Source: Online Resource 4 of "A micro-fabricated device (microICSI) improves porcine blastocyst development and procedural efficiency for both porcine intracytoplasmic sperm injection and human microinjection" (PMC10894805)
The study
The authors compare conventional intracytoplasmic sperm injection (ICSI), where a holding pipette grips the oocyte by suction, with microICSI, a 3D-printed array of microwells in which each oocyte is cupped in a hemisphere without a holding pipette. Most work used pig oocytes; a pilot used human oocytes.

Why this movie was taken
It belongs to the human pilot. Donated, vitrified and warmed metaphase II oocytes were injected with a 4 µm bead as a visual substitute for a sperm. Top row: conventional ICSI; bottom row: microICSI. Centre panels are transmitted-light microscope views (10x objective, 2x magnifier; no fluorescent marker shown); side panels are cameras on the operator's hands. The caption does not mention these cameras, but the file number matches. In the array, a slot admits the injection pipette to the microwell and hemisphere. Each row has a timer (min:s); yellow numbers beside the side panels count hand adjustments between controllers. Scale bars 100 µm.

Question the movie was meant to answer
How does injecting a human oocyte compare between the two methods, in handling, time and hand adjustments?

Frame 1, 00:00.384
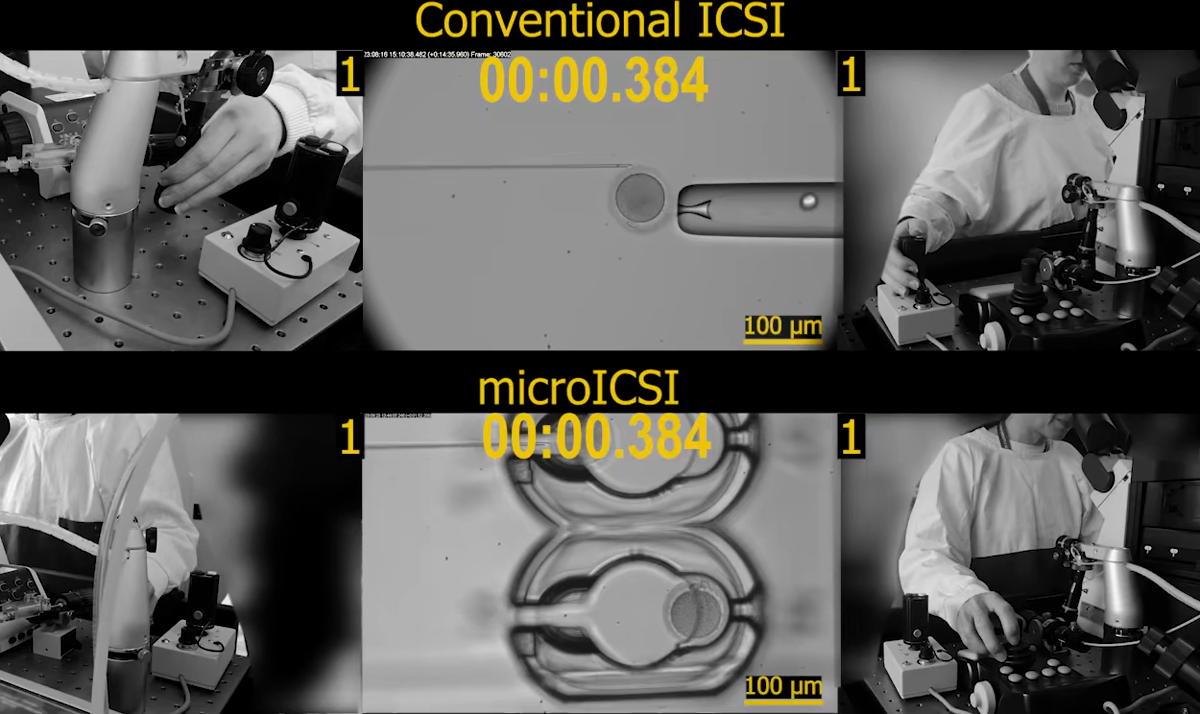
Each row shows human eggs arrested at metaphase II, waiting for a fertilisation signal. Each egg's ooplasm is bounded by the oolemma and surrounded by a narrow perivitelline space and the glycoprotein zona pellucida. The meiotic spindle usually lies under the oolemma near the first polar body and is invisible in plain transmitted light, so in ICSI the polar body is usually placed at right angles to the needle's path (PMC12401136), although spindle and polar body do not always lie together. The needle must cross the zona, then stretch and break a very compliant oolemma. A bead can test that mechanical delivery, but it carries no sperm activating factor or genome, so this cannot test fertilisation. The experiment asks how securing the egg, by suction or in a cup, changes the work around that puncture.

Neither egg has been penetrated. In conventional ICSI the egg is round and still free of the holding pipette. The needle, carrying a dark spot that is probably the bead, lies against its upper edge, and a small body beneath the zona on the opposite side is probably the polar body. In microICSI one egg already sits in a hemisphere, but the needle is at the neighbouring well, where a second egg, largely hidden by the timer, lies at the slot end outside its cup. That second egg is probably the target. The dark arc across the cupped egg is probably the cup's rim, not a cleavage furrow.

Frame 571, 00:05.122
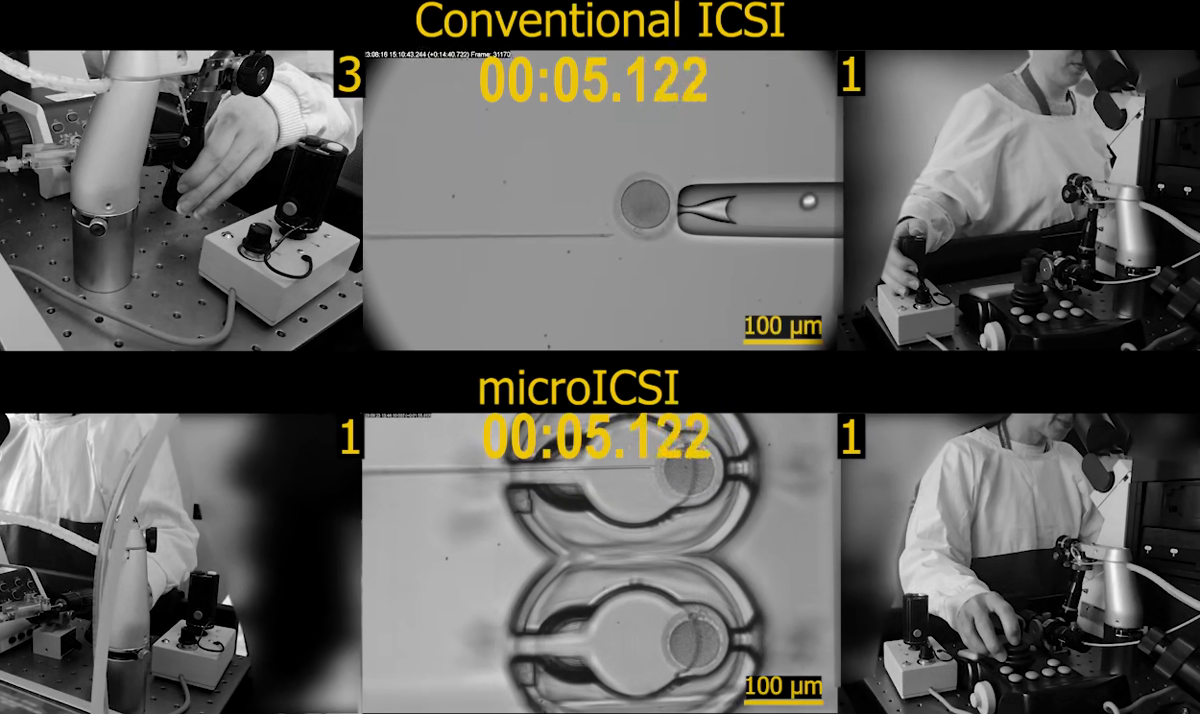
Conventional ICSI captures its egg by suction. The needle first pushes the egg level with the pipette's mouth, by about a fifth of the ooplasm's width in 0.3 s, then retreats below it. From 2.7 to 3.4 s the fluid interface inside the holding pipette jumps back, and the egg moves about a tenth of its width toward the mouth until its zona appears to bridge the gap. The ooplasm stays a zona's thickness away, so what is held is the zona. The interface then keeps creeping backward, which fits sustained gentle suction. The probable polar body stays low on the egg, roughly at right angles to the injection axis.

In microICSI the needle seats the target egg. It pushes the egg from the slot end across the well and into the hemisphere by about 4 s, with no suction. The egg stays round throughout, and no bead is resolved in the needle, so this is loading and perhaps orientation, not injection; the timer hides any polar body. At the end the needle rests just short of the zona. Both cupped eggs show the same arc, supporting the rim reading. The counters read 3 and 1 for conventional ICSI, against 1 and 1 for microICSI, so one needle has done the work of the capture step.

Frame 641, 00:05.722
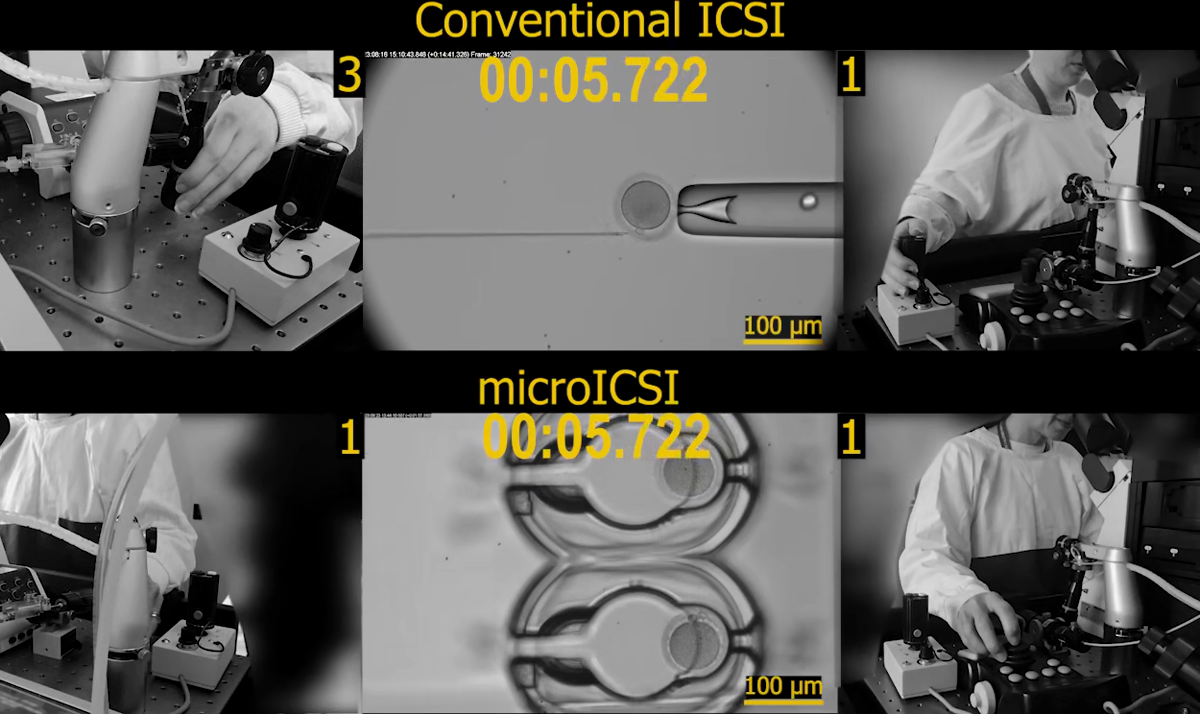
In microICSI the needle leaves the newly seated egg, withdrawing through the slot and out of view between about 5.3 and 5.7 s. The egg keeps its round outline and its place in the hemisphere. The needle never entered it, so this shows only that the cup holds an egg that nothing is pulling on; it says nothing about grip during withdrawal or about membrane resealing. Backing the needle away is probably preparation for the injection proper.

In conventional ICSI the needle moves under the egg's lower flank and reaches the zona close to the probable polar body. The egg begins to yield downward by only a few per cent of its width. Its zona still spans the gap to the holding pipette, and the fluid interface inside keeps creeping back very slowly, so suction appears to be holding. This contact looks like positioning or a test of the hold; no injection is seen. All four counters are unchanged.

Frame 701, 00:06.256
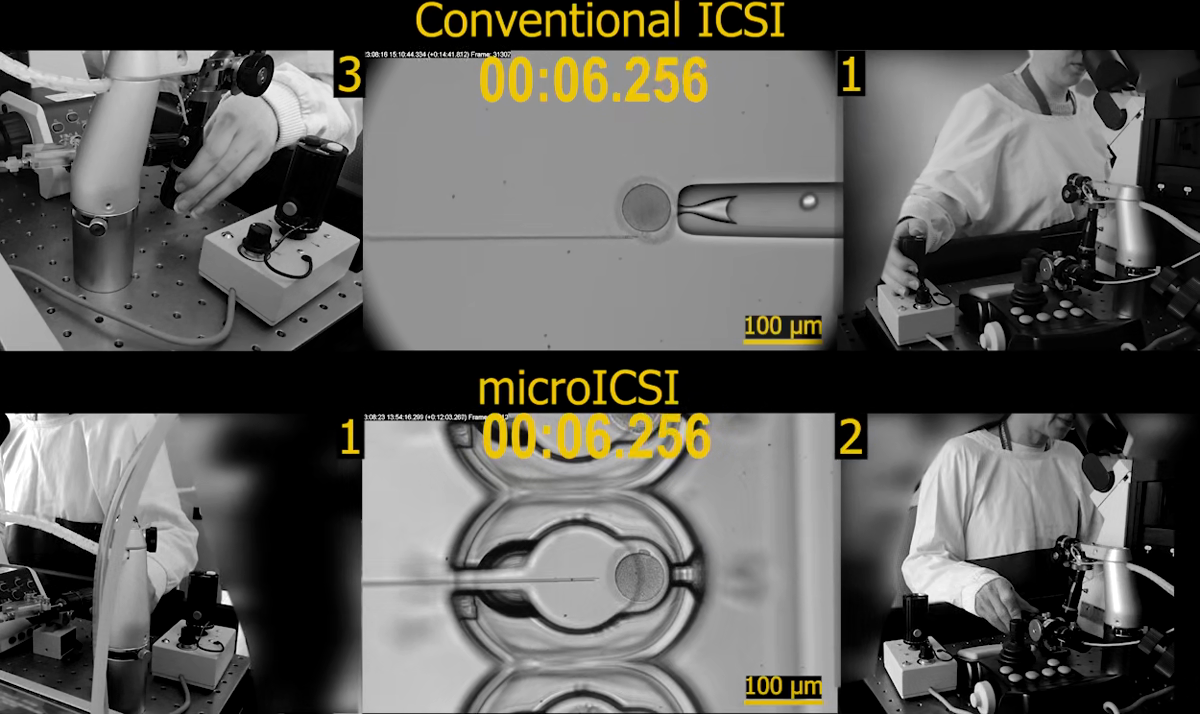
In microICSI a cupped egg now faces the needle on the injection axis, unpenetrated. The needle lies along the slot with its tip just short of the zona, and a small dark spot inside it is probably the bead. The egg is round, with no dent in its zona or stretched oolemma. A small body between zona and ooplasm, probably the polar body, lies at right angles to the needle, the usual placement for keeping the spindle off its path. One recording dissolves into another between about 5.8 and 6.2 s, so this egg cannot be traced to the one seated earlier, and picking up the bead falls outside the footage. The right counter rises to 2; no suction step is seen.

In conventional ICSI the needle presses further beneath the egg, which is carried down by about a twentieth of its width while its zona stays at the holding pipette's mouth. No clear rotation is resolved, so this still looks like positioning against the hold. Its counters remain 3 and 1.

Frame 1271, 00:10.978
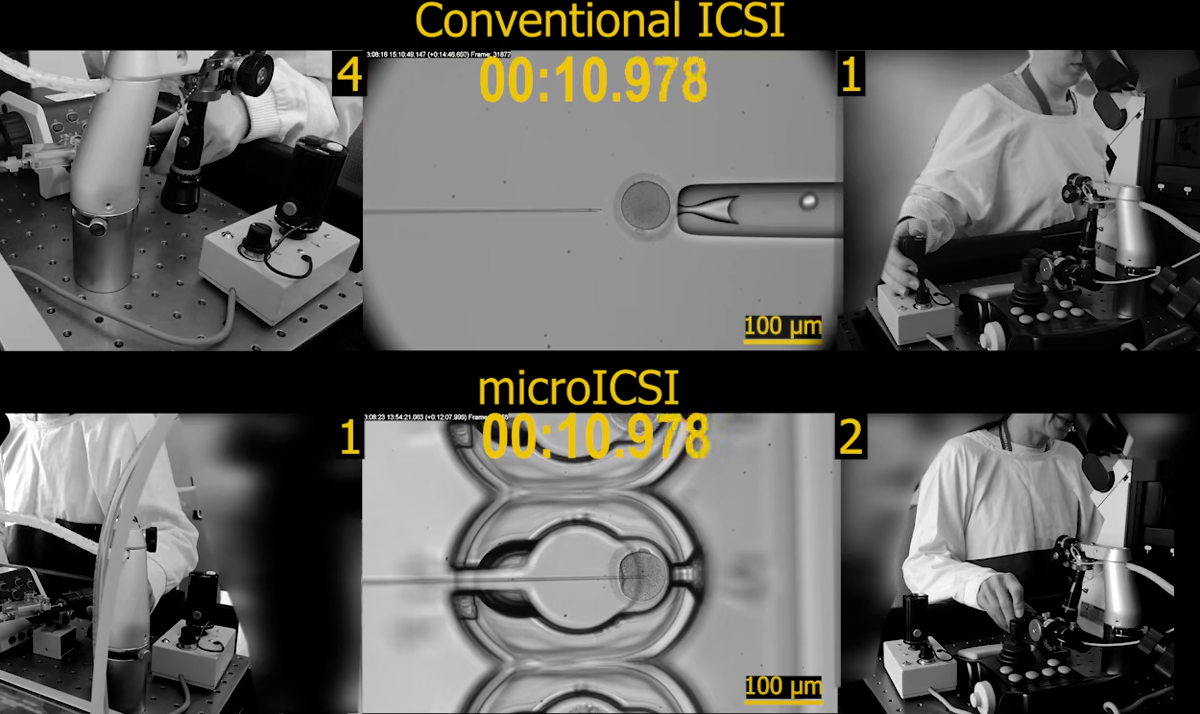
In microICSI the cupped egg takes the needle's load, its zona gives way, and suction then works on the oolemma. The needle meets the zona at about 8.6 s, and the back of the hemisphere supplies the counterforce. The ooplasm's near face is pushed in by about a fifth of the ooplasm's diameter. The tip appears beyond the zona at about 9.1 s, driving a V-shaped pit into the ooplasm. At 9.4 s the egg springs back along the shaft within 0.07 s, which fits the zona slipping over the needle. A funnel of oolemma still sheaths the shaft. The bead then waits in the needle until about 10.5 s, when it shoots back up the shaft at roughly six ooplasm diameters per second. Drawing ooplasm into the needle to ensure oolemma breakage is established practice (PMC7653966). The sudden flow, with the funnel becoming shallower at the same time, makes rupture at 10.5–10.7 s likely. Counters remain 1 and 2.

In conventional ICSI the needle bends the egg down by up to a tenth of its width; when the needle leaves, the egg springs back to the pipette's mouth, so suction holds. The needle then rises to the equator, stopping short of the zona. The left hand returns to the control used when suction first came on, raising the counter to 4, perhaps to firm the hold.

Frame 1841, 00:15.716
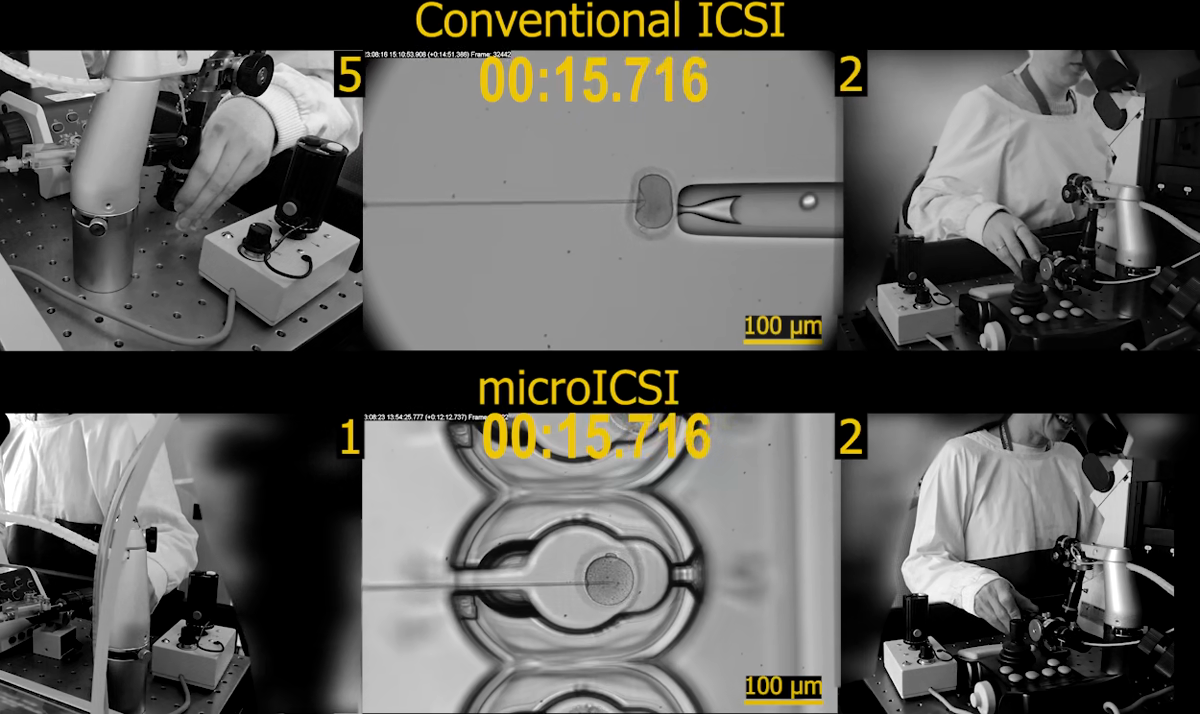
In microICSI the bead is delivered into the ooplasm, and the egg then rides out of its hemisphere on the retreating needle. The bead stops about three ooplasm diameters behind its delivery point at 11.2–11.4 s, then is pushed forward and reaches the tip at about 13.9 s. By 14.3 s it lies just beyond the tip as a second dark spot beside one that was there before injection. It stays in the ooplasm as the needle backs away, so delivery is visible. The dent left by the needle fades over the same seconds, which fits a broken oolemma relaxing. The egg starts to slide at about 14.6 s. The shaft still runs through the zona, so zona or membrane grip probably drags it: the cup resists push but not pull.

In conventional ICSI the needle now pushes the egg against the holding pipette. The ooplasm shortens by about a fifth along the needle axis and widens across it into a bean shape, with the tip driving a V-shaped pit into its near face and the bead still in the needle. The oolemma is stretched but need not have broken. Its counters reach 5 and 2; microICSI stays at 1 and 2, with its injection further along.

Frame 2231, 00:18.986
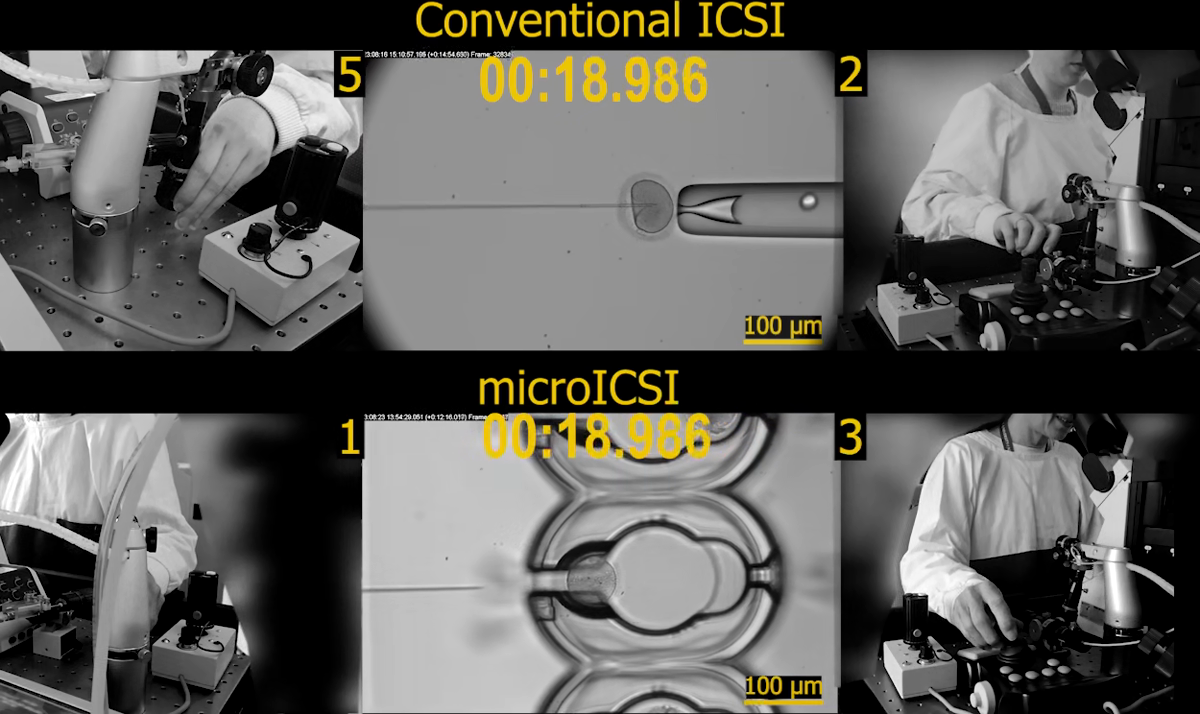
In microICSI the well wall takes over from the cup and strips the egg off the needle. The egg rides the shaft until about 17 s, still round, and meets the slot, which is too narrow for it to pass. The right counter rises to 3, and from 17.3 s the array shifts away from the needle with the egg lodged against the slot, so the tip slides out of the egg at about 18.1 s. Zona grip on the shaft probably outlasted the cup's hold, and the slot supplies the resistance to pull that the hemisphere lacked. The probable polar body stays at right angles to the needle during the drag. The bead remains in the ooplasm and nothing visible leaks, which fits a resealed oolemma.

In conventional ICSI the zona gives way at 16.05 s: within 0.07 s the egg springs back from the holding pipette along the shaft and the ooplasm partly rounds. A funnel of oolemma still surrounds the needle, leaving the near face flat. The operator then aspirates. The bead creeps back from about 17 s and accelerates roughly tenfold from 18.6 s as it leaves the egg, so the oolemma has probably broken late in this interval, although stronger suction alone could speed the flow. Counters stay at 5 and 2.

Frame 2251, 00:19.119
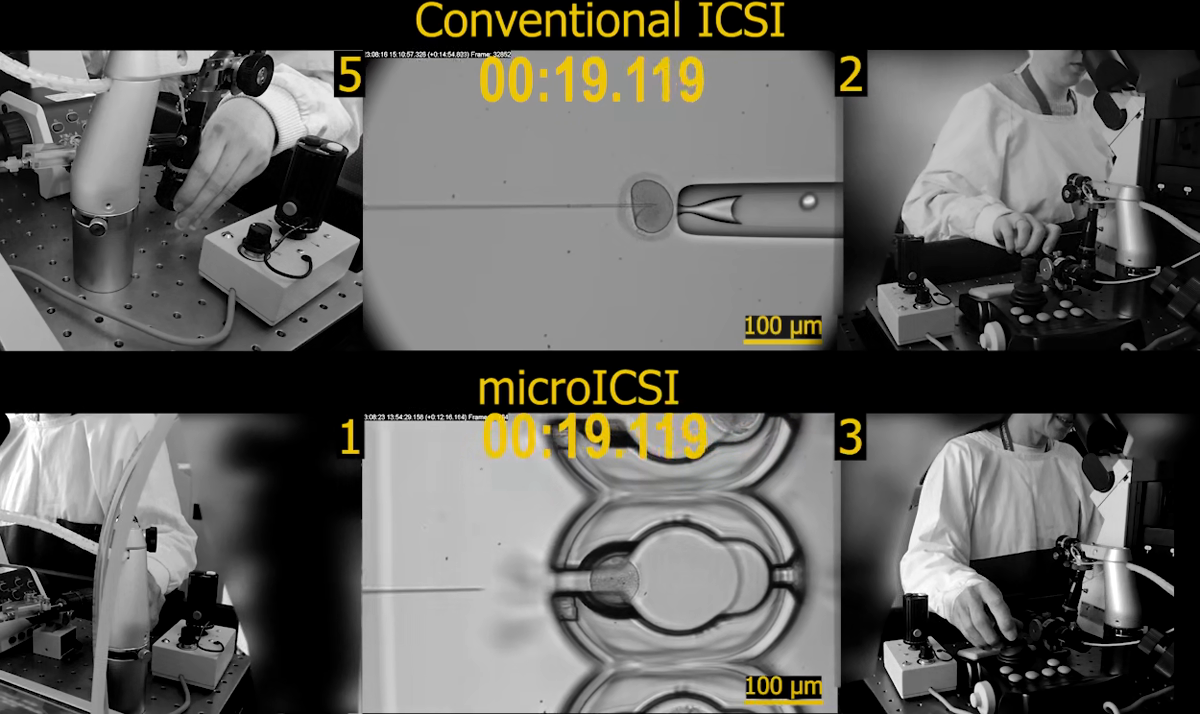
In microICSI the egg is off the needle and travels with its well. The array moves away from the needle tip by about half the ooplasm's width in 0.13 s, and the egg keeps its place against the slot without measurable lag or stretching. A zona or membrane tether to the needle would have drawn it out, so none remains, although the egg is still lodged in the mouth of the slot. Its ooplasm shows no leakage, and the delivered bead is still visible inside it as one of two dark spots. The interval is too brief to establish survival.

In conventional ICSI the bead runs on up the needle's shaft as the operator aspirates, by about a quarter of the ooplasm's width in 0.13 s, already outside the egg. The egg's outline does not change: its near face stays flat, with a funnel of oolemma around the shaft. Flow this quick while the egg keeps its shape fits ooplasm entering the needle through a broken membrane. All counters hold, at 5 and 2 against 1 and 3.

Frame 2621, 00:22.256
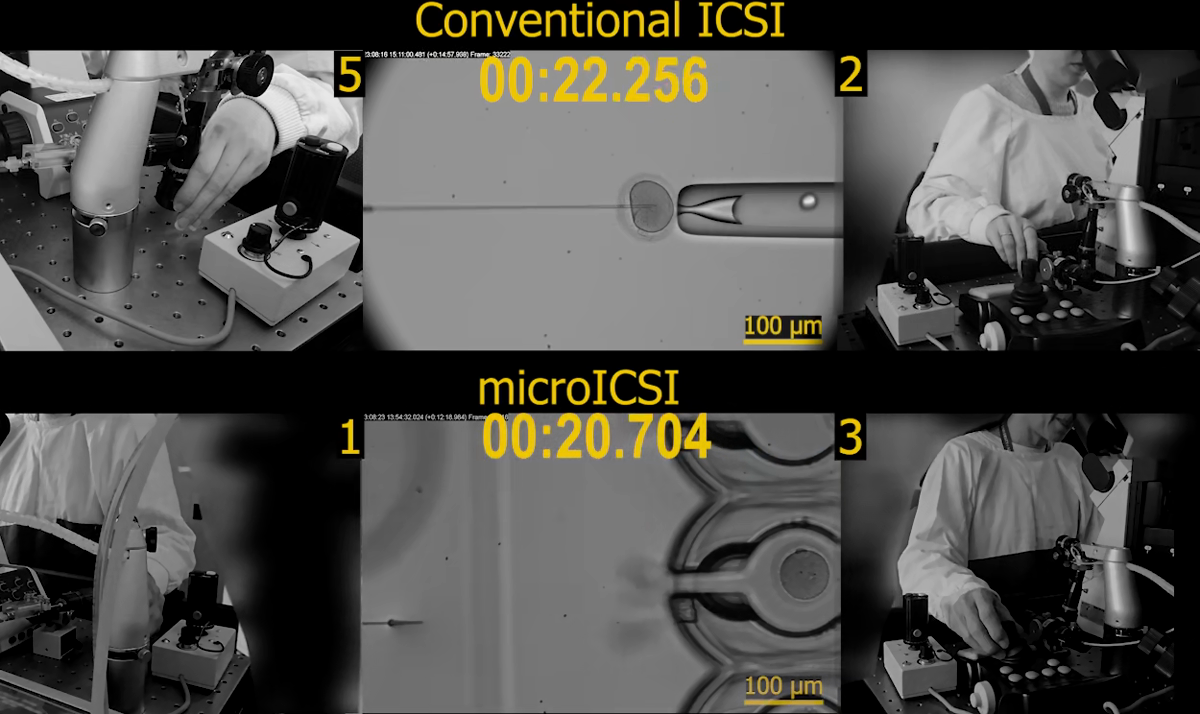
In microICSI the needle returns and nudges the injected egg off the slot wall, back into the middle of its well. The push takes about half a second, and the egg then stays put as the needle withdraws cleanly, so nothing tethers it. The deformable zona had probably kept it wedged in the slot. Back in open medium its ooplasm is as round as before injection, within a clear zona, with the bead inside and the probable polar body still beneath the zona. That fits a resealed oolemma, although survival remains unproven. The timer stops at 00:20.704 with counters at 1 and 3, four adjustments in all; the later dimming is an editing fade.

In conventional ICSI the operator reverses the flow. The bead reaches its furthest point, about two ooplasm diameters behind where it will be needed, waits there at 19.4–19.9 s, then is pushed slowly forward until it nears the zona. The egg stays on the needle with its near face flat. This slow return is the step that places the bead with little extra fluid, and microICSI has already completed it. Its timer continues, with counters at 5 and 2.

